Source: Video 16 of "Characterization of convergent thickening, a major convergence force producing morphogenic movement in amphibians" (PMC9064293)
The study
The authors use explants of Xenopus laevis gastrulae to examine how the involuting marginal zone (IMZ, presumptive mesoderm in its deep layer) and the neighbouring non-involuting marginal zone (NIMZ, presumptive ectoderm) move, adhere and generate force.

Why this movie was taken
It follows deep ventral IMZ plus NIMZ tissue, about 90° of the marginal zone, explanted without its superficial epithelium ("naked") and held under a cover glass. A companion movie shows the dorsal equivalent with the same settings; nothing printed in the frames tells the two apart, so identification rests on file name and caption. Single greyscale panel, 20X, Olympus IX70; no fluorescent marker is mentioned. Orientation is not stated. Captioned as stages 10.25 to 14 (1 to 7.25 h after gastrulation onset), 1.5 min per frame; stage 10.5 is at clock time 15:00. The printed clock runs from 13:58:32 to 21:38:04, longer than the captioned span. Scale bar 200 µm.

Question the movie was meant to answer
How do deep ventral IMZ and NIMZ tissues move relative to each other without epithelium, and does this change over time?

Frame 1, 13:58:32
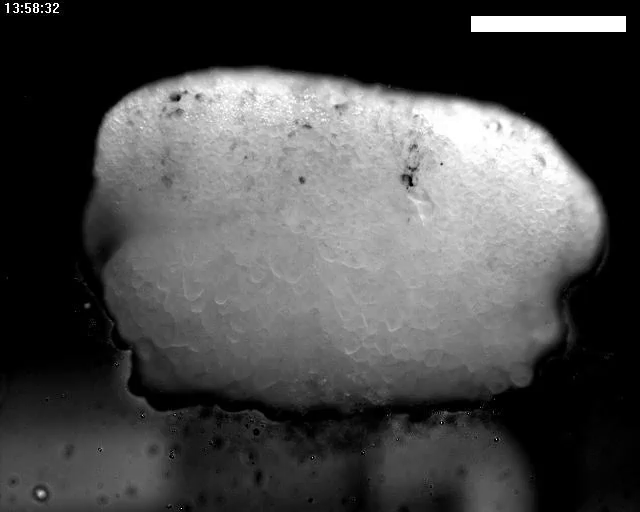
This is a living sheet of deep marginal zone from the ventral side of a *Xenopus* gastrula, joining two neighbouring populations. The deep IMZ is presumptive mesoderm, which in the embryo rolls inward over the blastopore lip. The deep NIMZ is presumptive ectoderm, which stays outside and spreads toward the blastopore. From other work, the IMZ can narrow around the blastopore by convergent thickening, shortening circumferentially while deepening, and also by mediolateral intercalation, which is strongest dorsally. Removing the epithelium tests what the deep cells can do through their own adhesion, cortical tension and motility.

At this point, about an hour before stage 10.5, the tissue is a single broad, cohesive slab, roughly 650 µm across, with no obvious separation between its populations. One half has a fine, tightly packed texture and a smooth, rounded margin; the other shows larger, individually outlined, bulging cells and a ragged edge. I would guess that the finer half is NIMZ and the coarser half IMZ, since cells generally get larger toward the vegetal side. Both flanks dent inward between these regions, perhaps where the IMZ begins to narrow, but cutting or healing could produce the same shape. One frame cannot show whether either tissue is converging, so the relative widths of the two halves are what to follow.

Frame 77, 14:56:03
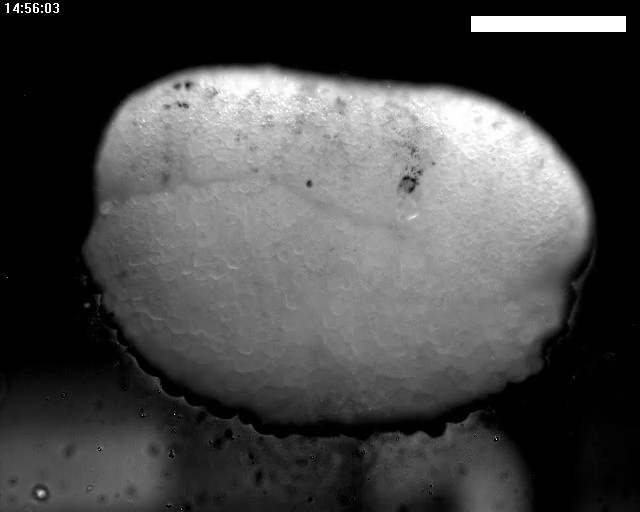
The IMZ has begun to spread over the edge of the NIMZ. Along one flank, a row of rounded IMZ cells appears by 14:18, crosses a shallow furrow and reaches the NIMZ surface, ending about 50 µm farther toward it by 14:56. IMZ cells behind this front travel roughly 40 to 75 µm, while NIMZ cells ahead of it shift less than 10 µm, so the front moves relative to the NIMZ. The advance is about 20 to 30 µm at mid-explant and smaller on the other flank. In cell aggregates, a less adhesive population can envelop a more adhesive one (PMC3925315), so a similar difference may drive this. Healing of a cut could explain the first step, when the furrow and flank dent fill in.

Vegetal IMZ cells meanwhile move up to 50 µm the opposite way, and the free edge loses its corners to become a smooth, scalloped arc about 30 µm farther out. The IMZ surface is therefore extending both ways, probably as cells flatten or deeper cells surface. It has not clearly narrowed across its middle, so convergent thickening is not evident. The front stays sharp, with no sign of mixing.

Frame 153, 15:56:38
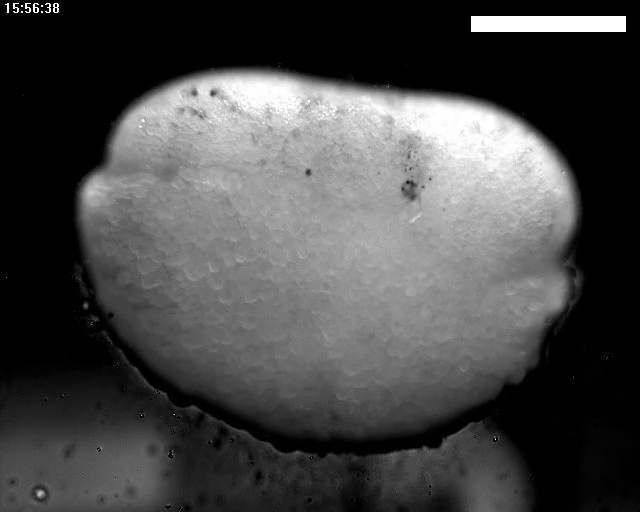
The IMZ continues to spread over the NIMZ, and its flanks now bulge past the NIMZ's while the NIMZ pulls inward. On the leading flank, the front gains another 20 to 25 µm and meets a pigmented NIMZ cell at about 15:05. Much of that cell is hidden by 15:30, so the IMZ is overlapping the NIMZ and not merely sharing an edge with it. Stage 10.5 (15:00) passes without the front reversing.

IMZ cells on that flank also stream outward by about 45 to 65 µm. Their shoulder first protrudes as a point, then rounds into a blunt lip beside the NIMZ by 15:56. On the other flank, a shoulder of rounded cells climbs about 25 to 30 µm toward the NIMZ. The NIMZ narrows by roughly 30 µm, and the pigmented cells near one flank move about 20 µm toward the midline. Both movements make the notches. Unequal surface tension or adhesion would produce them; NIMZ convergence is another possibility.

The IMZ is slightly wider, and its free edge is about 20 µm farther out, so its surface is still spreading and convergent thickening remains unproven. At mid-explant the relief at the boundary fades, but the pigmented cell there moves about 14 µm away from the IMZ, perhaps pushed ahead of its front. I see no intermingling of cells.

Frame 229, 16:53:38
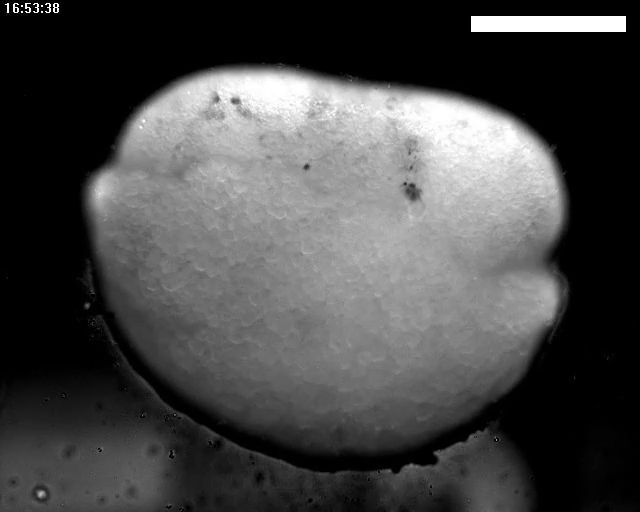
The spread of the IMZ over the NIMZ is slowing, while both tissues now narrow. IMZ cells at the front advance only about 8 to 13 µm on the leading flank and at mid-explant, and the opposite lip climbs about 13 µm. The IMZ shoulders draw in by roughly 20 to 30 µm across the explant, the first clear narrowing there, while the NIMZ loses about 30 µm. The pigmented cells near one NIMZ flank move about 25 µm toward the midline, but those at mid-explant barely shift sideways.

On the leading flank, IMZ cells keep streaming outward by 25 to 45 µm although the outline there retreats about 10 µm. They probably roll around the edge and out of view, so the outline alone hides part of the IMZ's movement.

The free edge advances about 20 µm, so the explant lengthens while it narrows. This fits cohesive tissue rounding up under surface tension and does not require convergent thickening, though depth is not visible and a contribution remains possible.

The notches extend inward as grooves, steadily on the flank with the blunt lip and less strongly on the other. This supports a tension or adhesion difference between the populations; stronger NIMZ convergence could pinch there too. I see no sign of mixing.

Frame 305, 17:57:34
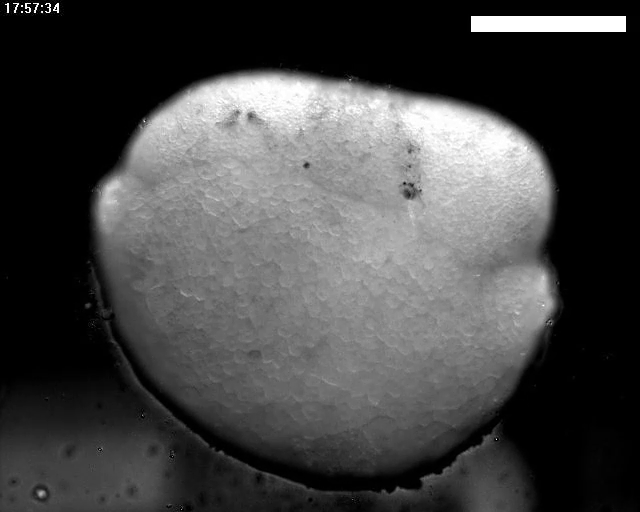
The IMZ's spread over the NIMZ stalls, and behind the leading flank its surface turns back. From about 16:55, IMZ cells there move 15 to 35 µm vegetally, having gone the other way before, while the front itself barely shifts. Cells must therefore be coming to the surface at the front, either deeper cells or ones that had been overlapped. On the other flank, the lip only holds its position or creeps forward.

Both tissues keep narrowing without their epithelium. The IMZ shoulders draw in by another 20 to 25 µm while the free edge advances about 25 µm; the NIMZ narrows by roughly 35 µm. Width lost and length gained are similar, so rounding under surface tension still suffices, with convergent thickening possible out of sight. IMZ cells show no obvious mediolateral elongation or alignment, so intercalation is not evident.

NIMZ cells do not move uniformly: the pigmented pair near one flank travels about 20 µm toward the midline and about as far toward the IMZ, while pigmented cells at mid-explant barely shift. The margin behind that pair follows less, so cells may be rolling over it into view.

On that flank the groove recedes toward the notch and the IMZ lip flattens. The opposite notch persists, and a boundary line reappears mid-explant, with the populations apparently still separate.

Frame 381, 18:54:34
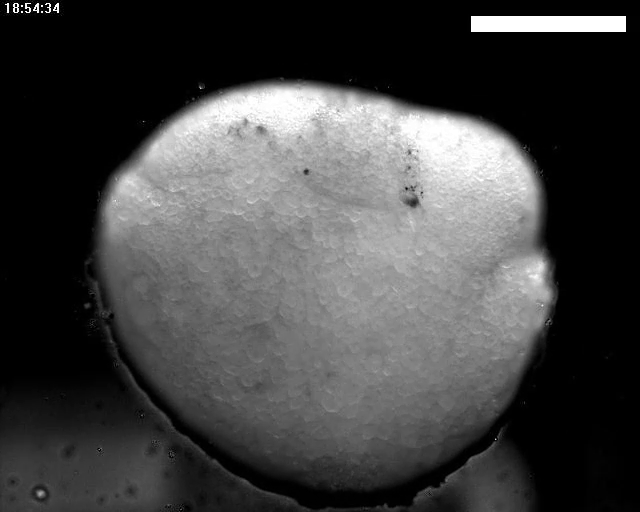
The explant's overall rounding is slowing, and its two flanks now differ: one boundary notch has nearly healed while the IMZ lip on the other keeps climbing onto the NIMZ. The IMZ shoulders narrow by only about 10 µm, and the NIMZ by perhaps 20 to 35 µm. The IMZ free edge advances about 20 µm, but the opposite NIMZ margin and the pigmented NIMZ cells move 5 to 18 µm the same way, so the piece lengthens little. Much of this advance is shared displacement and offers no evidence of stronger convergence.

On the blunt-lip flank, the IMZ shoulder stays bright and pointed past 18:26, then the notch is almost gone by 18:54 as the NIMZ draws in beside it. IMZ cells there still move 15 to 25 µm vegetally, so the smoother outline does not come from further spreading over the NIMZ. Probably the cells minimise exposed surface.

On the other flank, the lip advances about 13 µm while NIMZ cells in front of it shift only a few micrometres, so the IMZ is still closing over the NIMZ there. A uniform tension difference between the tissues cannot alone explain such unlike flanks; local cell arrangement or thickness must matter too.

Faint boundary lines persist near the healed flank and at mid-explant, with no sign of mixing.

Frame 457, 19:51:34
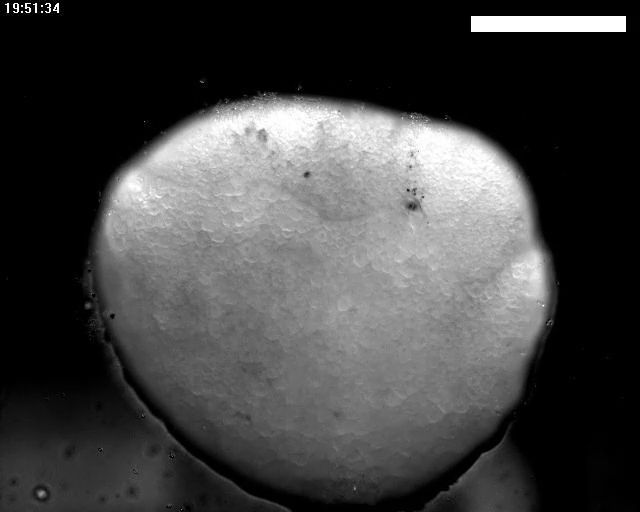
The outline is approaching a rounded shape, with the IMZ's narrowing stalled and the exposed NIMZ now shrinking from its free margin. The IMZ shoulders stay about as far apart as before, so these frames give no support for continuing convergent thickening. One NIMZ flank still draws in by about 15 µm, and the far NIMZ margin retreats about 20 µm toward the IMZ, losing most of its concave dip.

Pigmented NIMZ cells move only about 3 to 8 µm the same way, so the NIMZ shortens in view behind them. Its margin probably curls or thickens as exposed surface contracts, though tilting under the cover glass could contribute. The IMZ edge advances roughly 15 µm, leaving total length nearly unchanged.

The boundary itself moves unevenly. At mid-explant, IMZ cells slip about 15 to 20 µm vegetally, away from the nearly stationary pigmented cell, so the IMZ gives up a little ground there. On the flank with the remaining notch, the lip instead creeps another 5 to 10 µm toward the NIMZ, and the notch becomes shallower as the shoulder blends into the outline. The boundary arc remains, so smoothing has not visibly mixed the populations.

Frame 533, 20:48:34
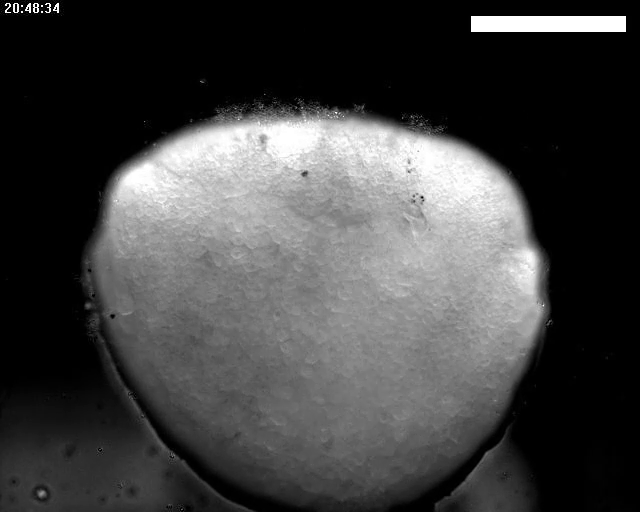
The NIMZ is still shortening in view, and most of that happens at its free margin. The margin retreats about 15 to 25 µm toward the IMZ, leaving granular residue where it used to lie, while the mid-explant pigmented cell stays put. The strip behind that cell therefore shrinks from roughly 95 to 75 µm, most likely because the edge is curling under or thickening as exposed surface contracts. One dark patch gradually fades, perhaps as a pigmented cell sinks or disperses its pigment.

On the flank that had turned back, IMZ cells now drift about 6 to 14 µm toward the NIMZ again. On the other flank, the lip gains about 6 µm while NIMZ cells move 5 to 9 µm toward it, so the NIMZ is squeezed between an advancing lip and a retreating margin. Slow renewed spreading of the IMZ would do this; shrinkage of the NIMZ surface, drawing its neighbours in, would look similar.

The IMZ's maximum width barely changes, so convergence there remains stalled. Its free edge passes out of the field, so length is no longer measurable. From about 20:20, a shallow dent and blurred bulge form on the nearly healed flank, vegetal to the earlier notch, so deeper IMZ cells may be pushing out. The mid-explant boundary, though faint, shows no obvious mixing.

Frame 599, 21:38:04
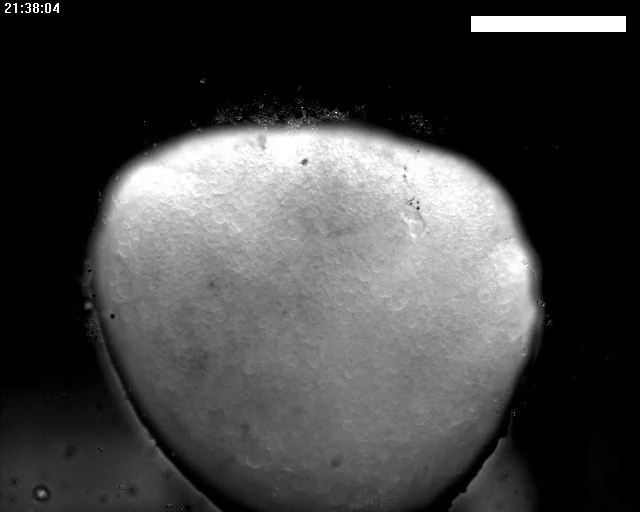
The IMZ closes in on the NIMZ along both flanks while the NIMZ surface moves over its free margin. IMZ cells advance about 6 to 13 µm on one flank and 12 to 20 µm on the other, where NIMZ cells move 4 to 18 µm to meet them, so the exposed NIMZ keeps shrinking.

The mid-explant pigmented cell, which had held still, moves steadily about 15 µm toward the free margin while the margin retreats 12 to 14 µm, so the strip between them shrinks from about 75 to 45 µm. IMZ cells just behind it move a few micrometres the same way and may be pushing it. Pigmented cells nearer one flank instead drift 5 to 12 µm toward the IMZ, so the NIMZ is shearing internally and not moving as a block. Probably its exposed surface is contracting and folding under; tilting alone fits these opposite movements less well.

The flank bulges subside and the remaining notch becomes shallower, narrowing the IMZ outline by only about 10 µm, which looks like slow relaxation more than renewed convergence.

Overall, the deep IMZ spread over the NIMZ without epithelium, fastest before 15:00. That spread later stalled on one side but continued slowly on the other, and the NIMZ stayed only partly covered. Both tissues narrowed, the IMZ mainly between about 16:00 and 18:00. Rounding can explain much of that; convergent thickening remains unproven without a view of depth.

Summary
Deep ventral IMZ, freed of epithelium, spreads partly over the neighbouring NIMZ while the explant rounds up. From 13:58 to 14:56 a front of rounded IMZ cells advances about 50 µm on one flank and less elsewhere, while NIMZ cells ahead barely move. By about 15:30 it has largely hidden a pigmented NIMZ cell. The NIMZ flanks draw in and IMZ cells bulge beside them, notching the boundary by 15:56. Between about 16:00 and 18:00 both tissues narrow: the IMZ shoulders close from roughly 640 to 600 µm while the free IMZ edge advances. From about 16:55 the IMZ stops gaining ground on the leading flank and its surface there flows back. The opposite lip keeps climbing slowly. After about 18:30 the NIMZ's free margin retreats 50 to 60 µm at mid-explant and about 85 µm near one flank, so the exposed NIMZ shrinks from both ends.

Partial engulfment and rounding fit differences in adhesion and cortical tension, with the IMZ probably the tissue that spreads more readily. Convergent thickening could contribute, but depth is hidden. Mediolateral intercalation is not evident. The boundary stays sharp, so I see overlap but no sign of mixing.

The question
Mostly answered. Naked ventral IMZ moves over the NIMZ, and the movement changes with time: fast before stage 10.5, still advancing for nearly two hours after it, then stalling or partly reversing on one flank and at mid-explant while continuing slowly on the other. Late in the movie, both flanks creep toward the NIMZ again, and its free margin retreats to meet them. A closer view of another ventral explant also shows IMZ shoulders climbing beside the NIMZ. The matching dorsal explant instead narrows to about two thirds of its width and elongates strongly; this ventral piece stays broad, so nothing here resembles convergent extension.

The IMZ's early bulging largely offsets its later narrowing, so its net change in width is small. A single view of unlabelled tissue without depth cannot separate convergent thickening from rounding, or show how far IMZ cells extend underneath. Filling of a furrow, perhaps left by cutting, may account for part of the first hour's advance. Tissue identities are inferred from texture, and the cover glass may constrain movement.

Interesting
1. IMZ spreading is uneven. The leading flank advances, turns back at about 16:55 and creeps forward again after 19:50; the other lip advances more slowly but gains about 80 µm in all. I am fairly sure of the pattern, not its cause. Local thickness or cell arrangement may set it; a labelled IMZ imaged in depth would show whether covered NIMZ is re-exposed.

2. NIMZ narrowing is uneven. A pigmented cell near one flank closes on the mid-explant cell from about 135 to 55 µm across the explant, while two central groups stay roughly 140 µm apart. Flank cells may converge or roll into view. I am fairly sure of the pattern, not its cause. Mosaic labelling with confocal imaging would distinguish these.

3. The NIMZ margin retreats late, leaving granular residue, while the central pigmented cell moves toward it. Its exposed surface may contract and fold under, or the NIMZ may be drawn into the IMZ. I am moderately sure of the first; side views, or lowering myosin activity at about 18:30, would test it.

4. Visible IMZ cell outlines seem smaller and less bulging at 21:38 than at 13:58. Division, tighter adhesion or smaller deep cells emerging could explain this, but the image also sharpens after about 16:55, so I am unsure. Membrane and nuclear labels would settle it.

